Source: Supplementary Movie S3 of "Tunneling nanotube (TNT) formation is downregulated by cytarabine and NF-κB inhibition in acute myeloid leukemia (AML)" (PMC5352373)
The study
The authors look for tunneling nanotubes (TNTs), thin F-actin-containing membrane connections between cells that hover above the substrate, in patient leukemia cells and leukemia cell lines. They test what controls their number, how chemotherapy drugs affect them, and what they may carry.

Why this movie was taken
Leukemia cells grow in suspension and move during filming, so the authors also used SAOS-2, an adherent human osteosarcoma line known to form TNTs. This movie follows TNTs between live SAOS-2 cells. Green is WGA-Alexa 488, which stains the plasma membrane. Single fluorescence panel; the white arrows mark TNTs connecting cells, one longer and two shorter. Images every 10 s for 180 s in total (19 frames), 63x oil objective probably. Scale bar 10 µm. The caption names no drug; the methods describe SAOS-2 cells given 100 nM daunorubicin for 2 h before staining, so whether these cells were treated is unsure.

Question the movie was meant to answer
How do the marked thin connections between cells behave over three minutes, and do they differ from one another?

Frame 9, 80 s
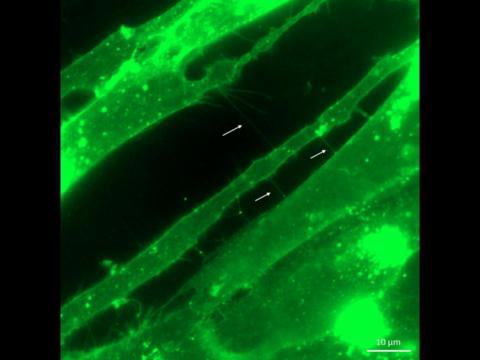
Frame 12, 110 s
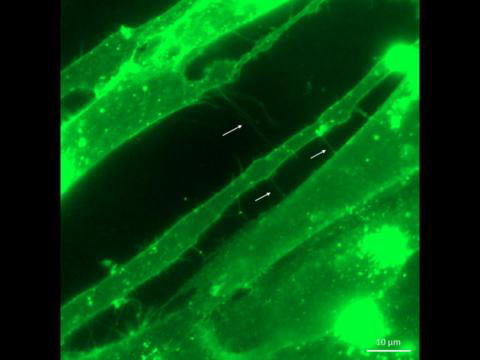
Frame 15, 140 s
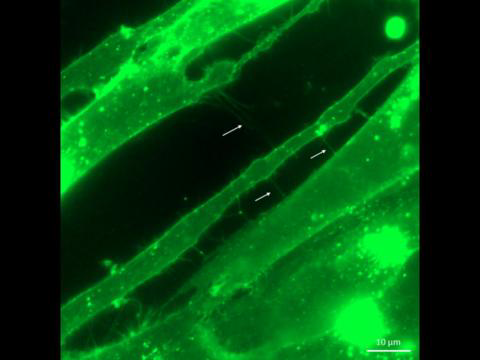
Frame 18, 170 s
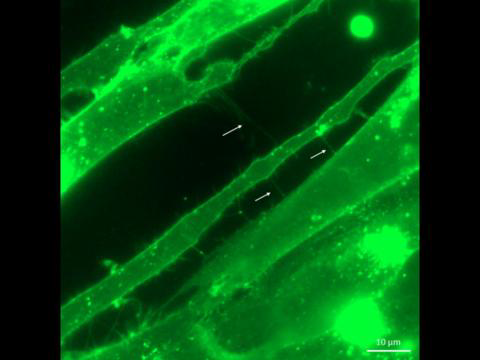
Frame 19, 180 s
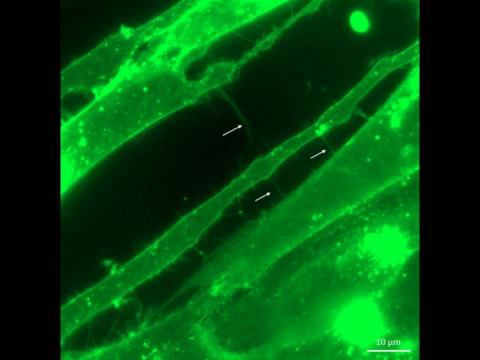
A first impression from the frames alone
The long tether bows, kinks, straightens on a shifted path and then loses continuity, without measurable separation of the cells. Frames: the tether is nearly straight until about 110 s, bows at 130 s, is dim at 140 s and kinked at 150-160 s. At 170 s a faint straight strand crosses on a displaced path. At 180 s a bright curved filament ends short of the process and a faint stub remains on the process. Inference: the sequence resembles loss or fluctuation of tension, sideways pulling, then rupture. The legend says stretched then broken, but the cell edges do not move apart, so simple overstretching by cell separation is not shown. Slack before failure would point to local detachment, loss of actin support or sideways load. A filopodium hiding the tube, or a tube leaving focus, remains possible, and breakage rests on one last frame.

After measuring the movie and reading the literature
Protrusions reach a thin cell tether, which kinks
In one movie, one thin thread between two bone-cancer cells stayed straight for about two minutes and then kinked after a finger-like protrusion from one of the cells came to lie along it; the cells did not move apart, and the last frame does not show clearly whether the thread broke.

What could not be tested comes first. This is one tether in one movie, in one focal plane, without an actin or flow marker and with no frame after 180 s. Physical contact, force and cause are therefore inferred; neither of the other two movies is a matched test.

The long tether joins a fringed cell to a slender process across about 20 µm. From 20 to 130 s it is practically straight, within 1% of the direct line; the reported bow at 130 s is only 0.3 µm. At 140-160 s there is an apparent kink of 1.1-1.8 µm. At 170 s a straight strand crosses on a shifted path; at 180 s a bright curved filament dominates.

The authors write that the tether was stretched and then broke. The flanking cell edges do not separate: from 80 to 180 s the gap changes by no more than about 0.1 µm, and a known 3 px shift is recovered. The first reader was right on this. Sideways lengthening of up to about 4% remains possible, but may include jumps between strands.

At 80 s two long filopodia appear at the tether root. One of the two closes on the tether and cannot be resolved from it by 120-130 s. The middle brightens two- to threefold, while the distal part and a short tether do not. At 140 s the bundle splays and the kink follows. At 170 s a curved piece lies beside the straight strand, so the bright filament of 180 s need not be the snapped tube. The distal strand is above background for 12 px, then is lost at the edge of that filament: a broken end and a Y-shaped contact are both possible.

I favour filopodial interaction at 50%. Against it, a separate small protrusion on the process also fades from 120 s and returns at 180 s, and a bright body drifts through the corner; flow or focus is the main rival at 25%. Cell edges keep their sharpness, so the whole field did not defocus, but the tether's own height is unknown. A still short tether (1 of 2 measurable) is weak evidence, being sheltered.

Nanotubes pulled sideways by a bead form V and Y shapes, bend under AFM load, and filopodia sweep and buckle. What is left is one possible example of a filopodium supplying the load, and a correction to the legend. Fast z-stacks with an actin marker, over many tethers, would decide.

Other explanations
1. Cell separation stretched and broke it (the paper says 'stretched' without naming the cause): about 5%. Against: gap constant within about 0.1 µm, 80-180 s. Sideways lengthening, at most about 4%, stays possible.
2. Slack or actin collapse within the tube, then rupture: about 15%. For: kink without separation. Against: straight strand at 170 s, if that is the same tube.
3. Medium flow, or tether and filopodia leaving focus: about 25%. For: a bright body drifts through the upper right, centroid (405,82) at 100 s to (359,22) at 180 s; the separate protrusion fades and returns. Against: filopodia are out at 80 s, before this body is seen; the edge sharpness of the process is not reduced (0.26-0.30 and 0.23-0.28 from 80 to 180 s), so no gross refocusing. The tether's own height is untested. The still short tether is weak evidence, being sheltered.
4. Original tether lost or replaced near 140 s, different filaments seen in turn: about 15%, overlapping with others. For: dim at 140 s, shifted anchor at 170 s.
5. Compression artefact alone: under 5%. Block noise hides the strand in frame 1, but the kink exceeds it.

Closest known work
Nearest: PMC9806176 (opened at passages). A bead pulled sideways bends T24 cancer-cell TNTs into a sharp V, sometimes drawing a Y-shaped tether, and they retract. Same: V-kink and return to straight. Differs: optical tweezers, not a filopodium. Left as new: one possible example of a cell's own filopodium doing this.
PMC9551289 (opened at passages): HEK293 TNTs bend under AFM load without breaking; those elongating faster than about 0.5 µm/min tend to break. Differs: no end separation here.
PMC8960877 (opened at passages): filopodia sweep, rotate, bend and buckle. Differs: no intercellular tether deflected in the passages read.
PMC11035862 (opened at passages): live TNT imaging, no matching event in the passages returned.
PMC5180355, PMC10711657 (not opened, abstracts only): filopodia and TNT formation.

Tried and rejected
Phase-correlation drift failed its injection control, replaced. First ridge trace locked onto the arrow, redone masked. Empty-strip control contaminated by filopodia in several frames, supplemented by 400 random placements at 180 s. Upper short-tether trace fell on the arrow, dropped. One flank gap misdetected at 40, 60, 70 s. The separate protrusion was meant as a flow witness, but it fades and gives no direction. Rejected: stretching by cell separation; smooth bow at 130 s. Withdrawn: 'threefold brightening' as a general figure (two- to threefold depending on measure).

